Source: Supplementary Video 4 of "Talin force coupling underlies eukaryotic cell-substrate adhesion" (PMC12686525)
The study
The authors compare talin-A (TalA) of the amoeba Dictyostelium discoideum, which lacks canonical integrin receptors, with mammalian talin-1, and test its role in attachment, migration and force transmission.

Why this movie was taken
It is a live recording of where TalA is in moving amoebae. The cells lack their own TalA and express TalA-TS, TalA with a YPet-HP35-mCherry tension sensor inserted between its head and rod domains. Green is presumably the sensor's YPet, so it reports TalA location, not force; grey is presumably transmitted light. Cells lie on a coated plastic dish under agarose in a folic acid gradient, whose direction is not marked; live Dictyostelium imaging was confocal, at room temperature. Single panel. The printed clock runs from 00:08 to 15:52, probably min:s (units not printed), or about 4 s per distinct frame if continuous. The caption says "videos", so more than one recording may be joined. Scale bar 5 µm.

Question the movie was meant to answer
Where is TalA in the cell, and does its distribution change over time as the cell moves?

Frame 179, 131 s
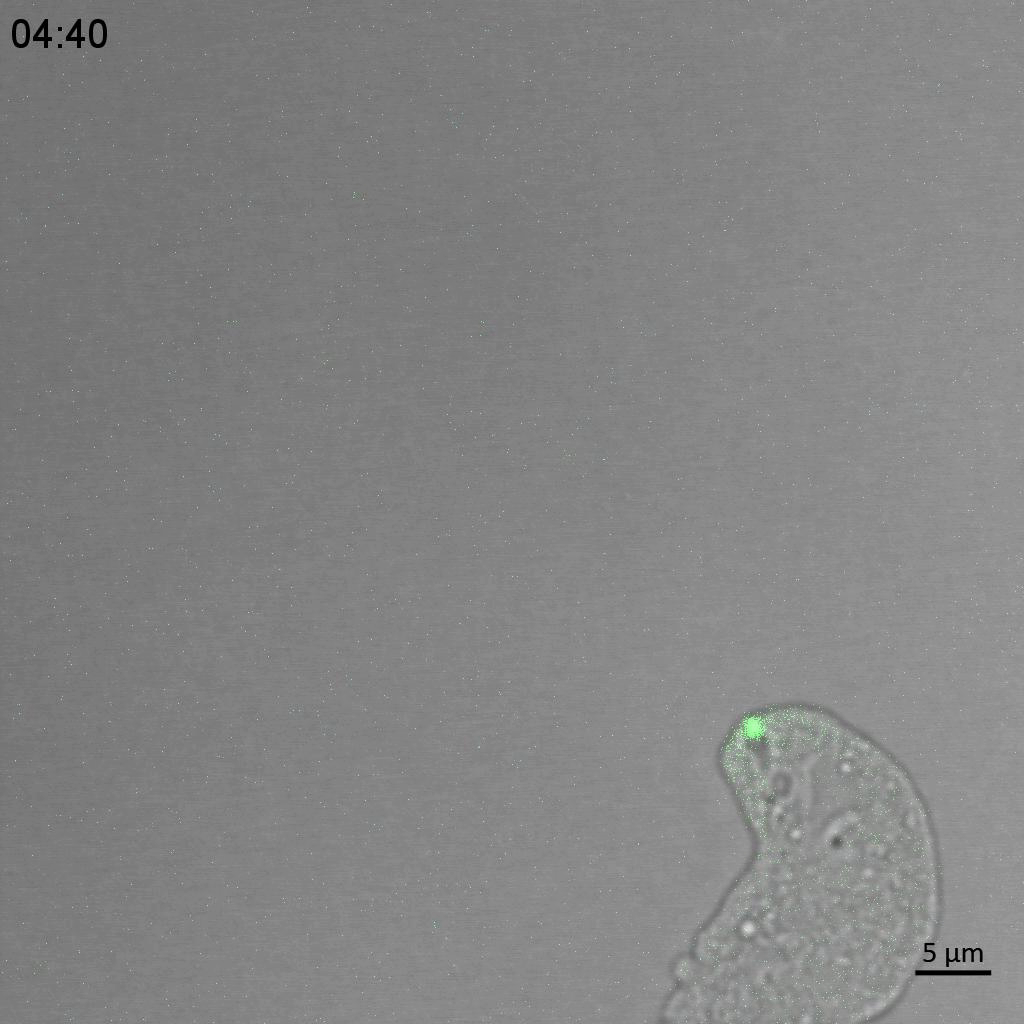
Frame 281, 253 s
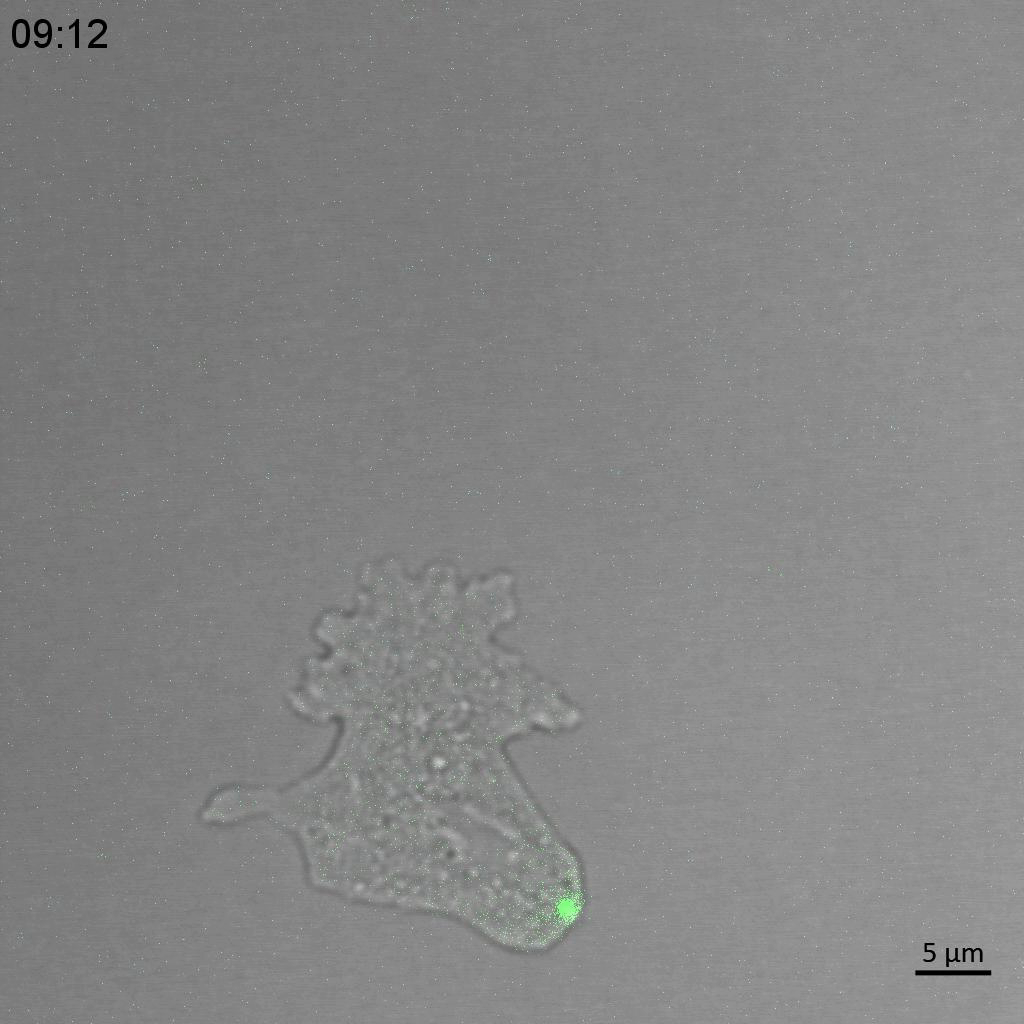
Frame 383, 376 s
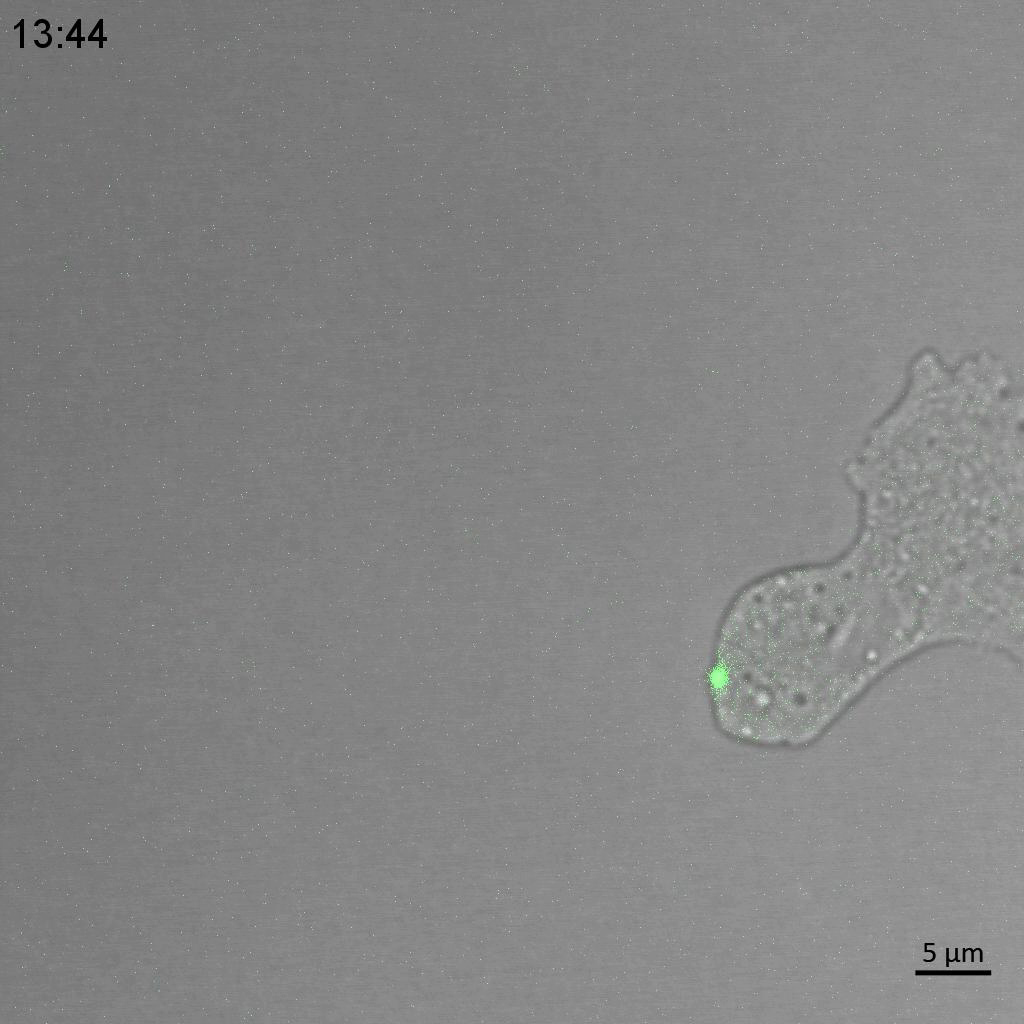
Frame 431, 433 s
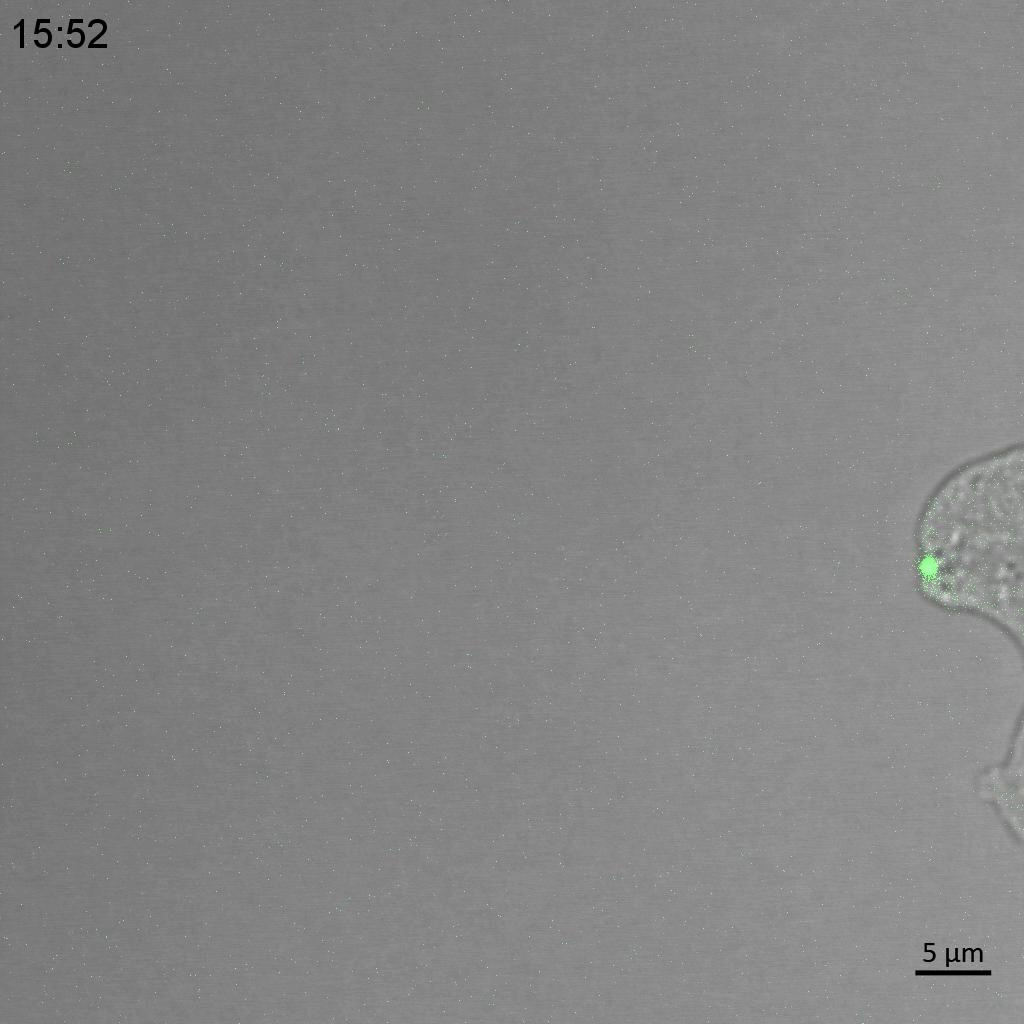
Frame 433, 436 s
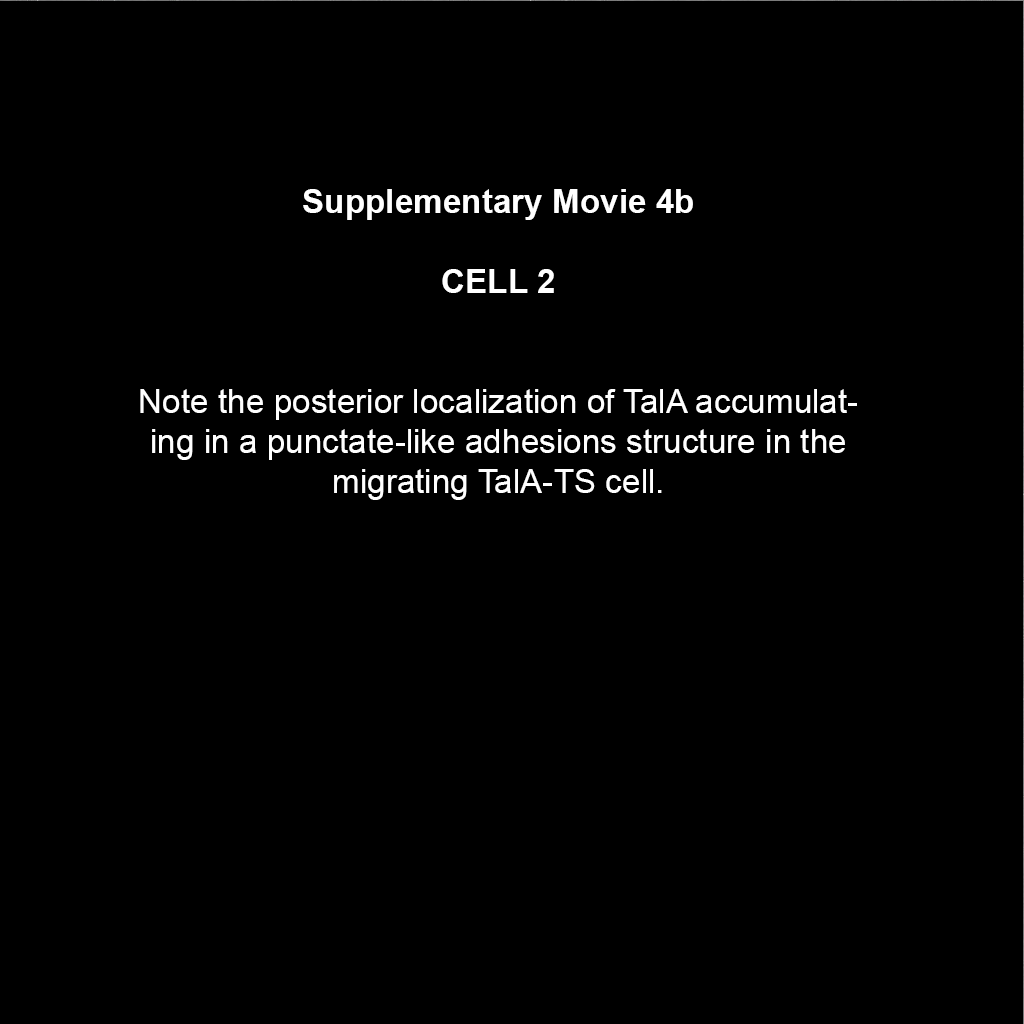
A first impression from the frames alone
The new tail ends at the old TalA patch: possible tail organiser. After a front switch the new rear lobe is first unlabelled and TalA lies on its side. The unlabelled margin then retracts until the patch is again the tail apex. In cell 2 this occurs while the patch is almost still (07:28-09:12), so the tail comes to the patch more than the patch slides to the tail. The patch may therefore predict, or help determine, where the final tail tip forms. The order of events is seen; a causal role is a guess, because the last slow-moving piece of cortex would become the tail anyway.

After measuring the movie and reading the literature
Tail returns to talin dot; passive mark suffices
In two crawling amoebae, a new rear end that formed away from an old adhesion dot later shrank back to it in 5 of 8 turns (the other 3 ran out of view or time), but a simulated speck that stays put until the retracting edge sweeps it along follows the dot in all 8, so these recordings give no need for the dot to choose the tail.

A causal test is missing: no TalA-null or SibA-null movie was available, and everything here comes from two cells.

Each amoeba carries one bright TalA dot near its rear as it crawls under agarose. The first reader saw that after a turn the new rear is bare, with the dot on its flank, and later shrinks until the dot is again the tail tip. This is seen. Of 8 bouts in which the dot lay over 6 um from the rear apex, 5 returned to under 3 um, 2 left the image and 1 was unfinished at the end. In cell 2 (07:28-09:12) the apex moved 8.1 um and the dot only 2.8. In cell 1 (11:28-12:16) both moved, 9.0 and 6.6 um. The tail clearly came to the dot, more than the dot moved, in 3 of 8 bouts.

Does the dot choose the tail? I compared it with a virtual mark that stays on the substrate until the retracting margin pushes it. Started at the dot, this mark ended within 1.2 um of the real dot in 8 of 8 bouts. Marks that ride with the cell body, or sit at the geometric rear, missed by 2-5 um. The dot's path can thus be had from the outline alone, without an instruction from the dot.

Some results go against a simple reading. In a single bout, marks started elsewhere on the rear mostly reached the dot in only 3 of 8 bouts, so the dot's starting place matters; they merge fully only over several turns, in cell 2. In one cell 2 bout the dot's site outlasted most of the rear margin, and at intermediate distances it outlasted the opposite flank 14 times against 10. Overall it was abandoned sooner, 59 against 27. The fit is also weaker in cell 1, where it depends more on the assumed depth inside the margin (0.71-1.51 um). Because the outline may already include a pull from the dot, a local holding role remains possible and untested.

The source paper reports the dot, its place in the least mobile rear part, its slow turnover and its substrate contact, but, in the text and figures seen, not the return after turns. Stationary TalA foci and posterior TalA were known. What is left as new is modest: a counted sequence after turns, and a simple passive account that matches it in these two cells.

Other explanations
1. The TalA patch organises or biases the tail tip (about 12%). For: in the cell 2 bout the patch site outlived 0.81-1.00 of other rear-margin sites (677-689); at lag 4-8 um the patch site lasted longer than the mirror flank in 14 image times and shorter in 10; in three cell 2 windows (667-713, 674-713, 751-785) the patch ended nearer the apex than nearly all other passive rear marks (0-1% as near). Against: over all lags the patch site lasted longer in 27 and shorter in 59 of 102 image times (16 ties; not independent); by bout of that test, longer in 2, equal in 1, shorter in 5 of 8. The passive mark suffices in 8 of 8 bouts.

2. The patch slides to a tail chosen otherwise (about 5%). For: it moved 6.6 um in cell 1, 331-349. Against: the passive mark ends within 0.8 um there, and the velocity apex is a poor predictor.

3. The dot as a local mechanical brake. Compatible with the leading explanation; untested here without TalA-null outlines.

4. Splicing or imaging artefact (under 2%). Two independent recordings, duplicates checked.

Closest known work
Nearest: PMC12686525 (source; passages and figures opened): same dot, at the rear, least mobile, seemingly anchoring. Left as new: the sequence after turns (5 of 8 bouts completed) and the passive-mark account of the dot's path.

PMC9197732 (review, opened by passages): its table cites Hibi 2004, TalA ventral foci stationary relative to the substratum during migration, and Patel 2008, small stationary TalA/PaxB foci. Same: substrate-static TalA. Differs: many small foci. Primary papers not opened.

PMC6449030 (opened by passages): posterior TalA with myosin II, explained by rearward cortical flow or binding to stretched actin; helps rear retraction. Differs: no tail choice after turns.

PMC10983970 (preprint, opened by passages): PaxB/vinculin adhesions as brakes. Differs: no tail positioning.

PMC8855053 (opened by passages): back protein Teep1; no turning sequence in the passages. PMC12340833 (opened; no keyword match). PMC3420178 (Tsujioka 2012, TalA in rear retraction): not in the open collection, not read.

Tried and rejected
First segmentation gave no output, replaced by a half-resolution version checked by overlay. The velocity-axis apex jumps during turns, so bouts were also measured along net displacement; the two definitions give different end distances for some bouts. Site residence against the mirror flank was tried as a holding test: it flags the visible cell 2 bout but is negative overall. Fixed, body-carried, half-carried and velocity-apex rules were rejected by error. My earlier wording that any inert mark would converge was dropped after the per-bout count (3 of 8). The time-reversed run fails as expected, but it mainly shows that sweeping by retraction is needed. Searches for tail memory or rear anchoring on turning found no direct match.

